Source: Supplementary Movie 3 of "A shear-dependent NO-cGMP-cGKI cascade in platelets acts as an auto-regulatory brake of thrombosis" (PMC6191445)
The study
The authors use mice carrying a fluorescent cGMP sensor (cGi500) to study cGMP signalling in platelets and thrombus formation, in flow chambers and in living, anaesthetised mice. NO-GC is the NO-sensitive guanylyl cyclase, the enzyme that makes cGMP in response to nitric oxide.

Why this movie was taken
It compares thrombosis with and without platelet NO-GC. An arteriole of the cremaster muscle was injured with a laser. Left: control mouse (NO-GC β1 +/fl). Right: mouse with platelet-specific deletion of NO-GC β1 ("NO-GC KO"). Both express the sensor in platelets through Pf4-Cre. Green is the sensor's YFP emission; it shows where platelets are, not the cGMP level. Intravital spinning disk confocal, 1 frame per second, 300 frames, clock 00:00:00 to 00:04:59. Broken white lines at the start mark the vessel walls; the arrow gives blood flow direction (top to bottom). Scale bar 20 µm. The exact moment of injury relative to the clock is not stated.

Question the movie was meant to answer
How does the platelet thrombus change over time after laser injury, and does this differ between the two genotypes?

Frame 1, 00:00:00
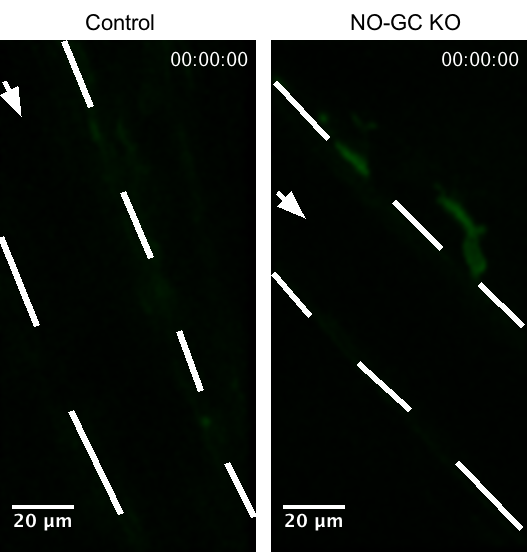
Both arterioles are still open and carry no thrombus: within the walls, roughly 40–45 µm apart in each mouse, the lumen is almost free of sensor signal. Platelets should be streaming through, but single cells in arteriolar flow probably pass too fast and too faintly to register, so only platelets that stop and accumulate will become visible.

Intact endothelium normally keeps platelets quiet by releasing NO and prostacyclin. NO activates NO-GC in the platelet, and the resulting cGMP acts largely through cGMP-dependent protein kinase I to dampen calcium release, granule secretion and integrin αIIbβ3 activation. Laser injury overrides this restraint: in such models, thrombin and exposed adhesive surfaces activate the first platelets, which recruit others through ADP and thromboxane A2, while shear pulls loosely bound cells away. Deleting NO-GC only from platelets tests how much this cGMP brake limits growth or stability of the clot, with endothelial NO production genetically untouched.

In the knockout, elongated, branched cells already carry the sensor along and outside one wall. Their shape and location suggest perivascular macrophages, since Pf4-Cre can recombine in some leukocytes; they are unlikely to be an early thrombus. Because the signal reports sensor-bearing cells, cGMP itself cannot be read here.

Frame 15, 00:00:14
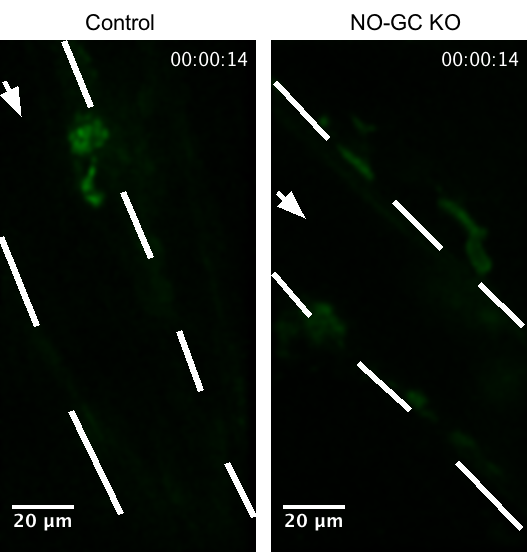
Platelets are now arresting on the injured wall in both mice, and a thrombus is starting. Nothing has stuck at 9 s; the first few platelets sit on the control wall at 10 s and a faint group on the knockout wall by 10–11 s. By 14 s each genotype has a cluster about 13 µm across, so injury probably fell within a second or two before 10 s. Capture within seconds fits rapid thrombin generation and tethering through GPIb and integrins, as known from other laser-injury work.

In the control, the cluster packs more densely between 12 and 14 s and trails a strand downstream, probably loosely joined platelets drawn out by flow. Single platelets are scattered through its lumen for one frame at 2 s and again at 13 s, the supply that feeds the clot. In the knockout, the main cluster is fainter and spreads across the wall line, perhaps because some platelets enter the damaged wall, while small patches dot the wall downstream, perhaps shed and re-attached platelets.

Initial capture thus does not visibly start sooner without NO-GC; brightness is a poor guide to size across animals. The knockout's branched cells stay put, supporting their identity as resident tissue cells.

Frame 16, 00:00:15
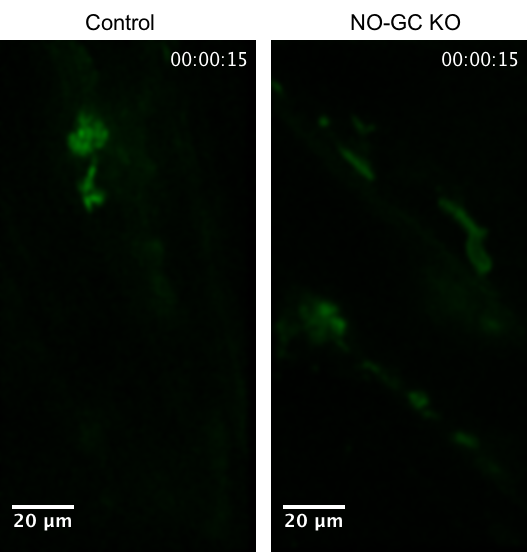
Both thrombi hold on to their first platelets through this second of flow, with little clear growth. In the control, the cluster stays about 13 µm across and its downstream strand keeps its place while its free end changes shape slightly. Those platelets are therefore held against the drag, probably by early integrin bonds or by wall contact outside this optical plane.

In the knockout, the cluster looks brighter and more lobed, but the resident cells on the opposite wall sharpen too, so a small focus shift may explain much of this and it cannot be counted as faster recruitment.

The knockout's patches, about 40 and 60 µm downstream, have not moved, and a thin strand where the wall marker had been now joins their line. They are firmly attached rather than rolling. My earlier idea of shed platelets is less secure: some could be sensor-bearing wall cells coming into focus. Neither vessel yet shows a genotype effect on growth.

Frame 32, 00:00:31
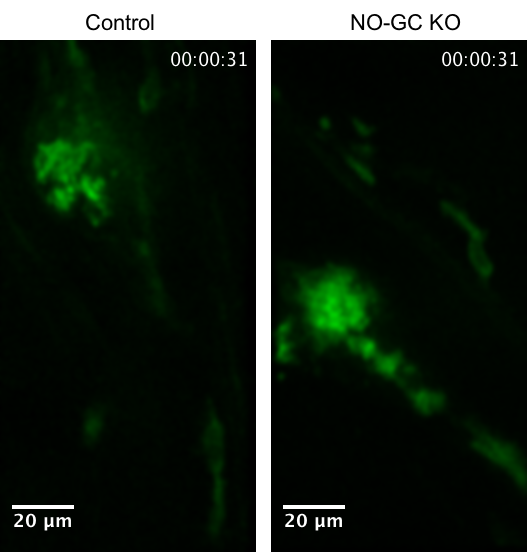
Platelet recruitment now outpaces loss in both mice, and both thrombi roughly double in width, to about 20–27 µm. Released ADP, thromboxane A2 and thrombin probably drive this by activating αIIbβ3 on arriving platelets.

In the control, the main mass widens and absorbs the downstream strand by 23–26 s, but stays open and ragged. Between 27 and 31 s its upstream edge drops about 7 µm downstream; shedding, sliding under flow or a focus change could explain this.

In the knockout, the mass packs densely and bulges nearly 20 µm into the lumen, near half the vessel width. The resident cells do not brighten with it, so this is real accumulation. Platelets also fill the gap to the first downstream patch, which stays anchored, forming a beaded chain along the wall. A second clump, about 12 µm across, sharpens near the opposite wall from 18 s, creeps roughly 15 µm downstream in 4 s and is gone at 23 s. It moves far too slowly to be carried freely in arteriolar blood, so it was probably stuck to wall just above or below this plane, slid under drag and then embolized.

The knockout's tighter, longer deposit fits loss of the cGMP brake, but the knockout too loses platelets early, and injury size could also differ.

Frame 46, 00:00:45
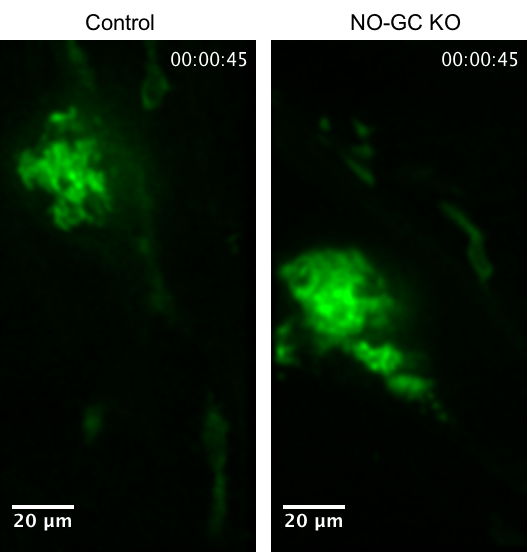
Both thrombi keep gaining platelets, and the knockout's also begins to shorten along the wall. In the control, platelets add mainly on the flow-facing side, where an open tuft forms by 43 s and extends the mass to about 40 µm long and 30 µm wide; the earlier upstream loss was therefore temporary.

In the knockout, the main mass reaches about 36 µm across, mostly after 40 s, and bulges about 25 µm into the lumen. Its nearest downstream patch travels steadily some 7–8 µm back toward it, against flow, while the opposite resident cells stay still. I called that patch anchored, but it is being pulled, probably by platelet actomyosin contracting through integrin links; local wall contraction is an alternative. The farthest deposit, still bright at 35 s, vanishes within the next second while the neighbouring patches and resident cells stay sharp. Flow has therefore probably torn it away whole, so even without NO-GC some platelets hold only weakly.

The knockout's larger deposit fits a weaker cGMP brake, but one plane cannot give volume.

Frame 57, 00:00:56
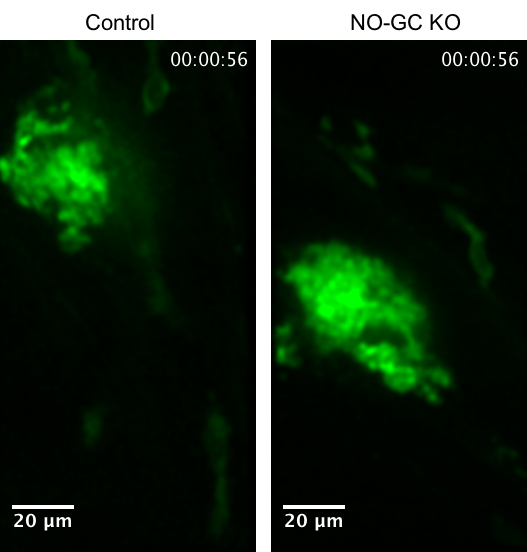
Both thrombi are still gaining platelets, but the knockout's now grows mainly downstream rather than further into the lumen. Its luminal front gains about 4 µm, while the downstream shoulder advances 11–15 µm. From about 52 s the shoulder sends an arc of platelets down to the patches, leaving a gap with little signal. Platelets probably accumulate where flow slows in the lee of the mass, though drag could also be bending loosely bound cells over. The second patch moves another 3–4 µm upstream with no matching shift of the resident cells, consistent with continued contraction, and the beaded tail behind it thickens as platelets join.

The control mass lengthens at both ends, from about 40 to 47 µm, and spreads into the lumen beyond the edge of view, reaching at least 33 µm from its wall, no less than the knockout. Its flow-facing tuft keeps rearranging and by 56 s forms an open loop, suggesting weaker packing than in the knockout. The genotypes thus differ more in compactness than in recruitment. That fits loss of the cGMP brake, but one vessel each cannot establish it.

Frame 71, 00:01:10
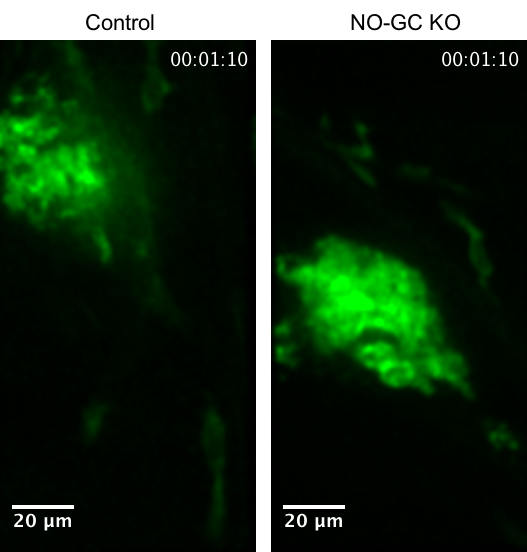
Both thrombi keep gaining platelets, and in this plane each spreads by roughly a quarter, though the control stops enlarging by about 1:03 and then remodels. In the knockout, the lumen-facing flank advances about 4–5 µm, and its outline smooths as platelets fill a notch. The shoulder's tail extends about 5 µm downstream, and the low-signal gap beside the patches narrows to a crescent, consistent with infilling and tightening.

A deposit near the earlier far-downstream site reappears by 58 s. Faint beads of platelets briefly span toward it at 0:58–1:00, and it then shifts about 3 µm, upstream and into the lumen, while the resident cells stay still. The thrombus may be pulling on it through that thread, though the wall could also be contracting.

In the control, platelets fill the flow-facing loop into an open mesh and extend it 4–5 µm upstream, while the downstream lobe stretches about 8 µm and thins to a strand, probably through drag and shedding. The mass reaches at least 36 µm into a lumen about 42 µm wide, so intact NO-GC has not kept this clot from nearly spanning the vessel. Looser cohesion fits the contrast, but spread out of view prevents comparing total size.

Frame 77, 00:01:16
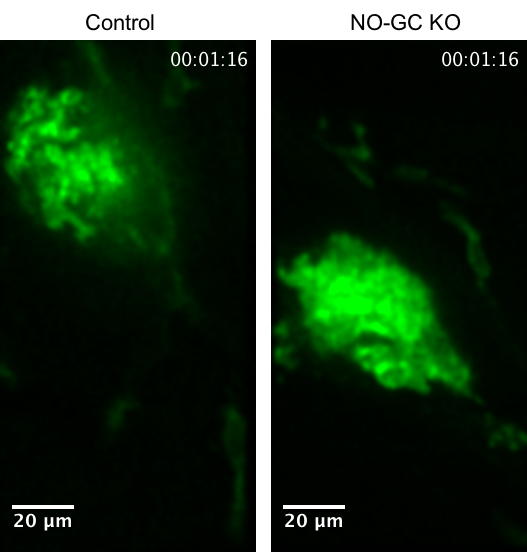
Both thrombi now mainly reorganise and fill in rather than enlarge. In the control, thrombus and surrounding sensor-bearing tissue cells shift together by about 6–7 µm at 1:13, so tissue or stage movement, not platelet migration, displaces the mass. The shift brings the previously hidden luminal edge into view, giving a footprint of roughly 40 by 50 µm. The flow-facing mesh draws back slightly as its faint loops give way to thicker strands, probably by folding or loss of loosely held platelets, although focus may contribute. The old downstream strand fades while another lengthens from the underside, suggesting that drag keeps reshaping weakly joined platelets.

In the knockout, platelets close more of the crescent gap and smooth the outline, with little luminal advance. The tail sends a fine thread toward the far deposit, which widens but no longer moves upstream; this again supports a platelet link between them. The knockout remains denser, consistent with losing the cGMP brake, but the footprints differ less than their compactness.

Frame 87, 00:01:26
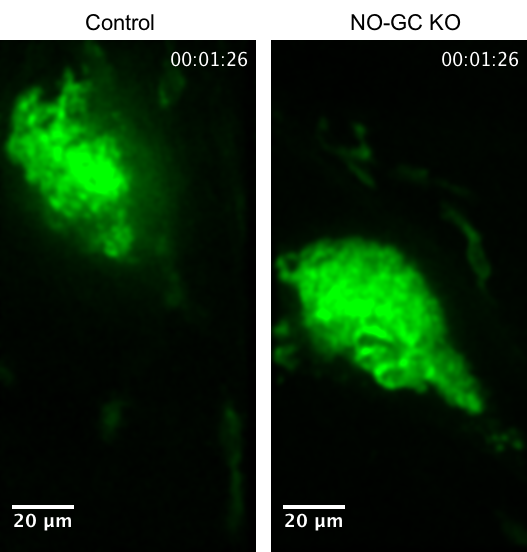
Both thrombi keep most of their platelets, but the control rearranges while the knockout fills in and elongates. In the control, the coarse mesh gives way to a denser core, probably as platelets are added and drawn together; the nearby tissue cell also changes appearance around 1:21, so a focus shift may contribute. Platelets spread along the downstream underside by 1:21, then by 1:23 separate into a faint cluster that compacts into a lobe by 1:26, still attached through a neck. Drag probably pulled loosely joined platelets into the lee without breaking them away. A thin strand also extends several micrometres upstream from the flow-facing edge.

In the knockout, platelets round off the upstream shoulder and advance the luminal flank about 3 µm. The tail thickens along the earlier thread and lengthens about 8 µm, but the far deposit dims and remains separate. The crescent gap persists, so infilling there has stalled. The control's denser core narrows the compactness contrast, although its edges still reshape more.

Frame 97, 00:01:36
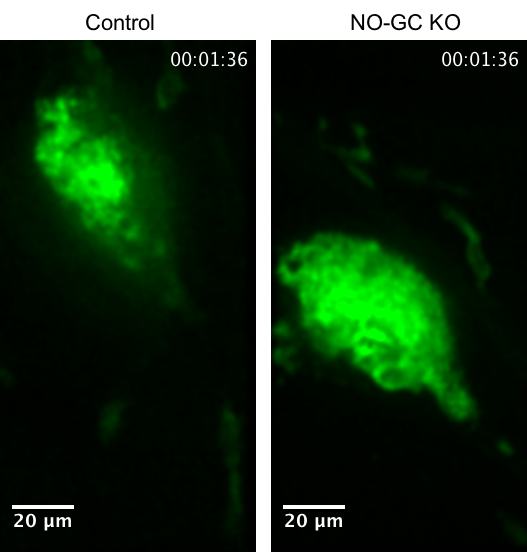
The control thrombus now loses a substantial part of its outer shell, while the knockout sheds only the end of its tail and keeps its mass. In the control, the luminal flank loosens by 1:31. By 1:33 it has gone, leaving a fragment about 7 µm across beside the mass, which has disappeared by 1:34. That edge retreats 7–10 µm while the tissue cells stay put, so this is probably embolization; within three seconds the footprint, until then not far below the knockout's, falls by about a quarter. The downstream lobe then thins and the upstream strand shortens, but the core remains. This fits a tightly held core under weakly bonded outer platelets, as described in other laser-injury work.

In the knockout, the tail stretches about 12 µm to the far deposit by 1:31, then is short again one second later, with only a small remnant beyond it by 1:33. Drag probably snapped it, though recoil may contribute. Meanwhile the luminal flank advances at most 2 µm and platelets partly fill the crescent gap, so infilling there has resumed. The footprints now clearly diverge, consistent with cGMP limiting shell stability, though local shear could also differ.

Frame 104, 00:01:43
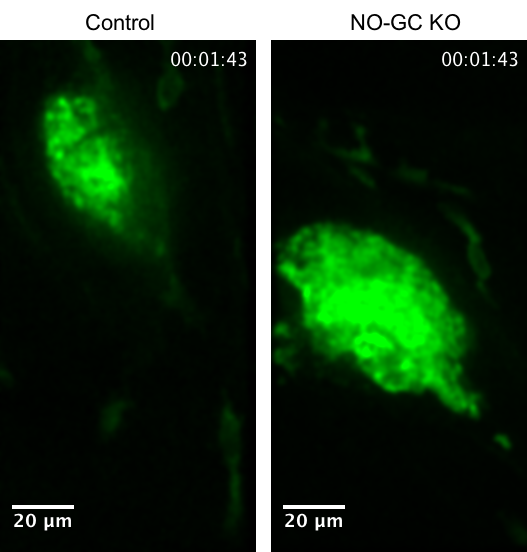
The control thrombus keeps losing its outer platelets, while the knockout continues to gain them. In the control, the downstream lobe thins to a faint haze by 1:40. Platelets on the flank away from the tissue cells then bulge outward at 1:41, sit farther downstream at 1:42 and are gone by 1:43. Flow probably slid this loosely bonded layer along the surface and carried it off. The main mass shortens by roughly 10 µm while the tissue cells stay still, and a narrow cleft now separates its upstream part from the retained core.

In the knockout, the flow-facing edge advances about 3 µm, and a new granular bulge adds about 5 µm to the luminal flank, mostly after 1:41. Platelets also fill much of the downstream loop and crescent gap, and the interior brightens, consistent with tighter packing or greater depth. The tail frays but holds. This widening contrast suggests that platelet NO-GC limits shell retention more than initial capture, though local shear remains an alternative.

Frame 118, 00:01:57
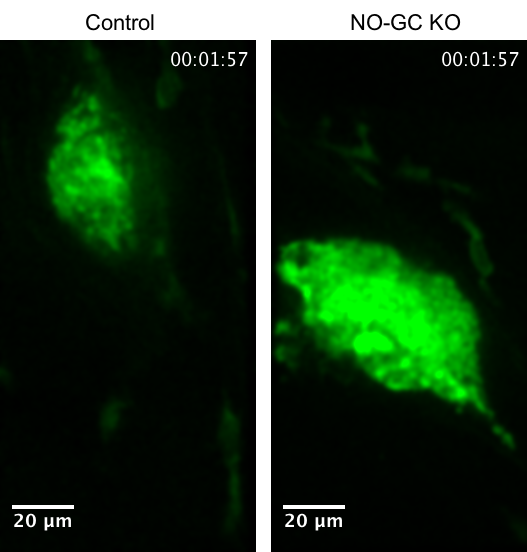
The knockout thrombus comes closest to closing its vessel while its outer platelets begin to yield to flow, so its shell is less fixed than I implied. Its flow-facing edge retreats about 5 µm, mostly after 1:50, while the luminal flank moves 4–7 µm outward farther downstream and fills the notch above the tail. By 1:57 that bulge reaches about 40 µm across a lumen some 44 µm wide, which probably speeds the blood squeezing past and raises the shear on it. The resident cells stay put, so drag is probably sliding shell platelets along the surface, with some new recruitment or loss possible. The small downstream loop fills abruptly between 1:45 and 1:48, and by 1:50 the tail sends a fine, intermittently visible thread toward the remnant beyond it.

In the control, platelets bulge a few micrometres into the lumen at 1:48 and are gone by 1:50. The cleft then fades, the upstream part narrows to a ragged tip, and the mass extends about 7 µm downstream, mostly after 1:55. As it dims, spreading, looser packing or focus could contribute. Both shells are mobile, but the knockout retains far more platelets, still consistent with a missing cGMP brake.

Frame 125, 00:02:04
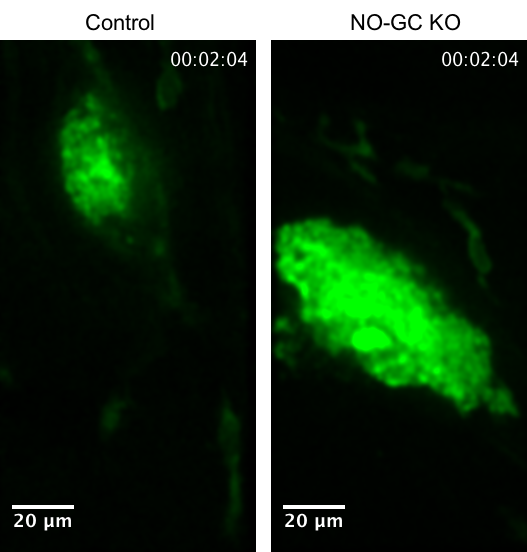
Platelets in the knockout are joining at the flow-facing end while its outer shell slides downstream, supporting the sliding I proposed earlier. The upstream edge advances steadily by about 6–7 µm, and platelets nearly fill a small gap there, so recruitment continues. Meanwhile the luminal bulge moves down the flank, leaving its former shoulder up to about 10 µm lower. By 2:02 it buries the thin tail in a blunt lobe, which lengthens at 2:03. By 2:04 the lobe has shortened to a stump with a small clump on a narrow neck, so drag probably tore part away. The dense interior and resident cells stay put: a firm core, probably contracted and bound by stronger integrin links, under a yielding shell.

In the control, the faint downstream extension lengthens at 1:58 and is gone by 1:59, so loosely bonded platelets probably embolized. The flank also retreats about 4 µm and little returns. Both shells shed, but only the knockout visibly replaces its losses, consistent with lost cGMP restraint on recruitment as well as retention.

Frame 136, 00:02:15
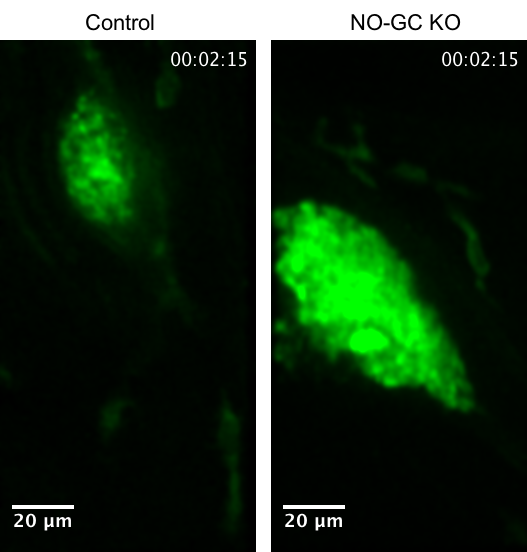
The knockout thrombus reaches its largest extent and then starts to shrink: platelets accumulate at the flow-facing end while the downstream lobe is stripped away. The upstream edge advances about 6 µm into the oncoming blood and the remaining gap there fills, so recruitment is still active two minutes after the first platelets arrested. The footprint in this plane peaks at about 2,500 µm² at 2:08, when the lobe is stretched into a tail. The tail thins to a point at 2:10 and is blunt at 2:11, and by 2:15 the flank there has retreated roughly 10 µm. The dense interior and resident cells do not shift with it, so drag has probably pulled out and shed weakly bonded platelets, although some may have packed inward. The thrombus ends up tapered, a shape likely to lower drag.

The control core holds its size with no lasting gain. Its downstream tip briefly extends and shortens again, and at 2:08 single platelets stand out in the lumen beside it for one frame: platelets still arrive but few stay. Losing the cGMP brake thus appears to sustain recruitment more than to make the shell shed-proof, so retention alone, which I emphasised earlier, is too narrow an explanation.

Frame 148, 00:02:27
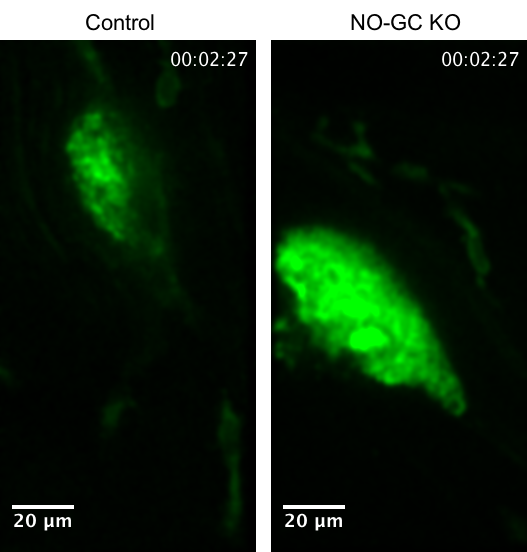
The knockout now loses platelets along its whole luminal face, so the gain I described as sustained recruitment was not stable. Its flow-facing edge retreats about 8–9 µm, mostly from 2:19 onward. The outer rim slides to a lower shoulder by 2:21–2:22, then in about a second the flank drops some 4 µm along its length. By 2:27 the mass reaches about 28 µm into the lumen instead of 33 and its footprint is a fifth smaller, which reopens the channel. This sequence fits a layer of weakly bonded platelets sliding downstream and shedding, while the dense interior and resident cells stay put. The new edge looks smooth and slightly blurred, so some shell may also have slipped out of the focal plane, although the resident cells stay sharp.

The control mass narrows to about 20 µm. Both its ends move roughly 6 µm downstream while its brightest core and the tissue cells barely move, suggesting upstream loss and downstream spreading rather than bulk sliding. Platelet loss and rearrangement therefore occur in both genotypes; the knockout still keeps a much larger deposit, consistent with a missing cGMP brake.

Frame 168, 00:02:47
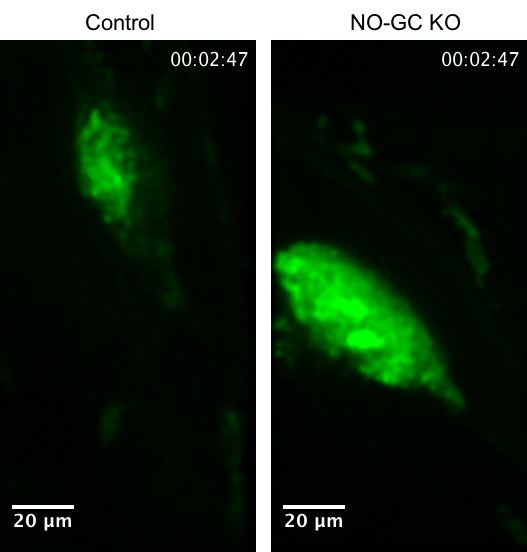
The knockout keeps losing outer platelets and the control exchanges them, each around a core that stays put. In the knockout, the flow-facing edge retreats another 5 µm and the luminal face draws in about 4 µm, gradually, so the footprint shrinks by nearly a fifth. At 2:44 the tail is drawn into a thread reaching about 13 µm farther downstream, and one second later it is short again, so drag probably snapped it, though it could have recoiled. The dense interior and resident cells barely move: the core resists flow, probably through contraction and stronger integrin bonds.

In the control, platelets gather on the luminal flank from 2:40 and slide downstream as a wedge at 2:42–2:44. At 2:45 the wedge has gone and the downstream end is thicker, and by 2:47 that too has been lost. This is shell sliding to the lee and shedding, seen almost step by step. At 2:44 single platelets also show in the lumen for one frame, probably because flow slowed briefly. Recruitment therefore still seems possible with NO-GC, but these platelets are not retained; my earlier contrast, that only the knockout replaces losses, was too sharp. The tissue cells dim, so focus may explain the control's slight shrinkage.

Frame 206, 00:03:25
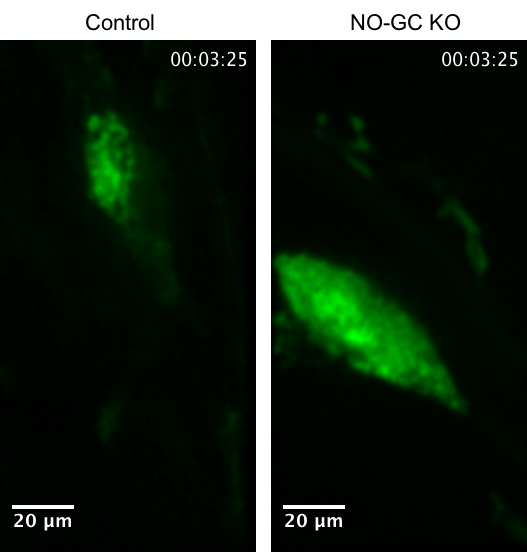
Both thrombi now hold their size apart from trimming of their outer platelets. In the knockout, the flow-facing edge retreats about 3–4 µm, mostly before 3:06, then settles, which fits exhaustion of the loosely bound upstream shell. The tail keeps turning over: it is short at 2:53, thick and blunt at 3:06, a thread by 3:12, a tip with a small clump just beyond it at 3:19, and compact at 3:25. Platelets probably still slide to the lee and break off in small clumps. The brightest core dims gradually; bleaching, focus or thinning could explain this, so it does not show core loss.

In the control, platelets bulge from the luminal flank at 3:00, sit farther downstream at 3:06 and are gone by 3:12, while the tissue cells stay put. This supports transient capture without retention. Its upstream part settles into a mesh with lasting gaps a few micrometres wide, possibly open pores or trapped unlabelled blood cells. The knockout stays larger and denser, consistent with a missing cGMP brake on how many platelets were packed in earlier.

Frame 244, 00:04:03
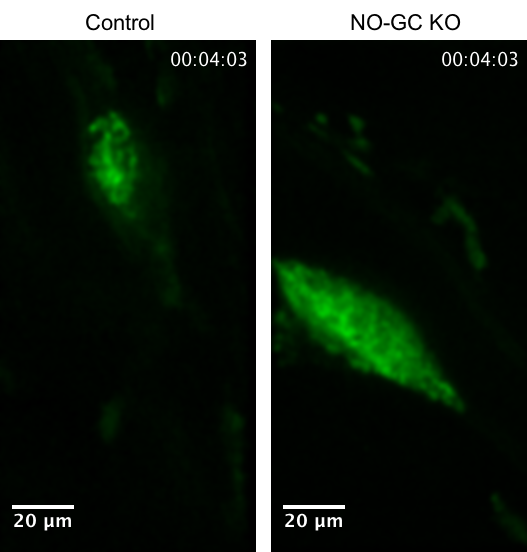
Both thrombi have settled into a persistent core, with platelet turnover confined to the edges. In the control, platelets form a lobe on the luminal flank at 3:38, though the tissue cells sharpen at that moment, so focus may contribute. With those cells back to their earlier look, platelets gather at the downstream end by 3:44, form a clumped tail about 15 µm long by 3:50, and are gone by 3:57. Drag probably slid loosely bonded platelets into the lee and shed them, while the open upstream mesh endured.

In the knockout, the flow-facing edge drops only about 3 µm and the tail repeatedly thins and blunts without net lengthening, so losses are small. Its bright core fades into an even, granular texture while the resident cells dim little, making bleaching alone less likely. Those cells do change outline and shift by one or two micrometres, so the focal plane has probably moved a little; core thinning or loosening could add to it. The knockout's lasting size advantage thus mostly reflects earlier accumulation, consistent with a missing cGMP brake.

